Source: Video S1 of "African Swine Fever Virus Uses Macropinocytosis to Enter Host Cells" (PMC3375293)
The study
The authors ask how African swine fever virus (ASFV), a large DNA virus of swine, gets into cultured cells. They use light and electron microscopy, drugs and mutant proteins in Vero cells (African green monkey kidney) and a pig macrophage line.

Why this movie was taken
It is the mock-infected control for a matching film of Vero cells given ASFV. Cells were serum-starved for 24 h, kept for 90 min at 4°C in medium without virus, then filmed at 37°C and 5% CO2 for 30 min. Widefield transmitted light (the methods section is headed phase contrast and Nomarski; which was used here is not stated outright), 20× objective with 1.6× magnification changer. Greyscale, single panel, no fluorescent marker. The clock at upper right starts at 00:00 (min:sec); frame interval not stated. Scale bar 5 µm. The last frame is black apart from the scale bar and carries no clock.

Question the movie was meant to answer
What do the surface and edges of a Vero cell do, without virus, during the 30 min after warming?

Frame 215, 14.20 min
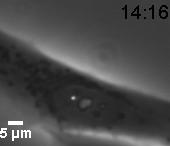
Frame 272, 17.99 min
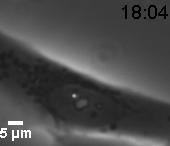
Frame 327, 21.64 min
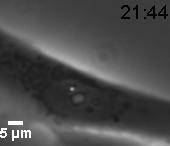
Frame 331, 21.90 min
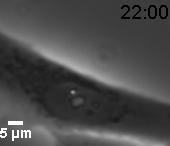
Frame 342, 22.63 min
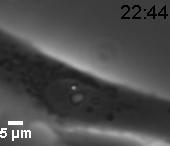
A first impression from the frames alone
The nucleus holds still for about 14 minutes, then starts a sustained drift along the cell. The paler oval stays nearly fixed along the long axis until about 14 min. With the other presumed nucleoli it then moves about 4 µm toward the granule-crowded end by the end of filming, roughly 0.25 µm/min, without a resolved reversal beyond the fast field jitter. A lag followed by persistent one-way movement suggests that something switched, not gradual recovery from cold. In other cells, nuclear movement in serum-starved cells is classically triggered by serum or LPA through actin flow coupled to the nuclear envelope. Here no serum addition is described, so the trigger is unexplained. Actomyosin imbalance, dynein at the envelope, or release of an anchor are inferences.

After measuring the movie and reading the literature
A resting cell's nucleus pauses, then slides sideways
In one uninfected monkey kidney cell rewarmed after chilling, the nucleus kept its place for about 13 minutes and then slid steadily toward one side by roughly a fifth of its own length; one other chilled cell, which carried virus, did not do this, and unprompted nuclear movement is already known in other stretched-out cells.

What cannot be tested comes first. The film has one mock-infected cell, no substrate marker, both cell ends out of view and no unchilled control. So the claim is about 1 cell, and the only other cell filmed, infected but starved and chilled alike, does not show it (0 of 1).

Within that cell the first reader saw something real. Three landmarks in the nucleus keep station along the cell for about 13 minutes, then move together toward the granule-rich end, 4.35 µm from minute 14 to the end by the scale bar, at 0.29 µm/min and without reversal. The left envelope tip shows the same hold and run. The hinge is at 13.5 min (12.5-14.2), but a smooth curve fits almost as well, and a second envelope measure starts a minute or two earlier. 'Something switched' goes beyond the data. Nor was the nucleus quite still before: its right end seems to have extended about 5 px.

It is not a shift of the frame: the neighbouring cell moves the other way. Whether the nucleus moves within its cell or partly with it is less certain. One edge feature stays put, but another moves left, and a crude flow measure gives the upper edge 3-5 px of leftward motion against about 12 px for the nucleus.

The likeliest reading, at even odds, is that the nucleus and nearby cytoplasm moved out of an arm that narrowed during the film. Distal narrowing starts near 10.5 min, but narrowing beside the nucleus runs from the start and has no matching hinge. Cause and motor are untested.

The link to warming is unsupported. Elongated cells move their nuclei without a stimulus: C6 glioma nuclei on narrow tracks oscillate at a median of 29 µm/h, and that paper cites the same in primary fibroblasts. A pause followed by a run is unsurprising in such cells (inference). What is left as new is only the setting.

The paper uses the film as a control for ruffling; keyword searches found no mention of nuclear movement. Figure 1C would mislead: by eye, its mock still stamped 16:00 matches the end of the film, and its 30:00 still looks like the first frame. The scale bar also fits 20x without the stated 1.6x changer, so true distances may be about 40% smaller (inference).

Verdict: real in one cell, unreported by the authors, a new case of a known behaviour, with no evidence for a cold-triggered switch. Many chilled and unchilled cells, filmed end to end with substrate markers, would be needed.

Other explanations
1. The cell body itself creeps left and carries the nucleus (0.3). For: upper-edge patches and one bump move left, granules left of the nucleus partly do. Against: an edge feature near x 88 stays; the nucleus moves further than the edge. Not excluded, because the cell ends are out of frame.
2. Delayed recovery from cold, such as microtubules and dynein regrowing (0.13). For: a lag after 4°C. Against: absent in the 1 other rewarmed cell (virus a confounder). No unchilled control, so untested.
3. Serum/LPA-type rearward movement by dorsal actin cables (0.05). For: directed movement of the kind seen in starved cells. Against: no stimulus described, no protruding front seen, and the bright dot over the nucleus crosses the axis rather than moving with it (dot height unknown).
4. Stage drift, focus drift or splicing (0.02). Against: opposite neighbour motion, no duplicated frames, continuous tracks and clock, flat background.

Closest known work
Nearest: PMC3972233 (opened, keyword passages). C6 and U87 glioma cells forced into a bipolar shape show unprompted oscillation of the nucleus or whole cell; C6 nuclei need dynein but not active myosin II, U87 movement is actomyosin-driven; median C6 speed 29 µm/h. It cites 'auto-reverse nuclear migration' in glioma and primary fibroblast cells. Same: elongated shape, movement along the axis with no added stimulus, similar order of speed (17 µm/h here by the bar, about 11 if the bar omits 1.6x). What is left as new: only the setting, one unpatterned, starved, chilled Vero cell with one 16-min run and no reversal seen.
PMC8043254 (opened, keyword passages): starved wounded 3T3 fibroblasts move the nucleus on LPA through dorsal actin cables. Differs: stimulus and wound edge.
PMC8730821 (opened, keyword passages): moving cell boundaries shift nearby nuclear surfaces. Same: flank narrowing with nuclear shape change. Differs: mainly about shape.
PMC3757563, PMC4446738 and PMC3907231 were tried and are not in the collection.

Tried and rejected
- Faint ring as a substrate marker: rejected, it does not share the field jitter.
- Fixed-position patch flow: unreliable at edges and for granules (for example +15 px net in the right cytoplasm, +20 px on the lower halo); its adverse readings are reported but not used for numbers.
- Adaptive template of the large nucleolus slipped by about 3 px as it changed shape; centroid and two other landmarks used.
- Forward track of the left envelope locked onto the bright dot, and the contact-spike track was lost; neither used.
- Cell narrowing as a synchronous trigger: hinges range from 6 to 23 min by position, so only a loose association.
- Bright-dot width as a scale check (3.2 px): not decisive.
- Searches on cold rewarming and Vero nuclear movement gave nothing closer. A last search failed because the allowance was spent.

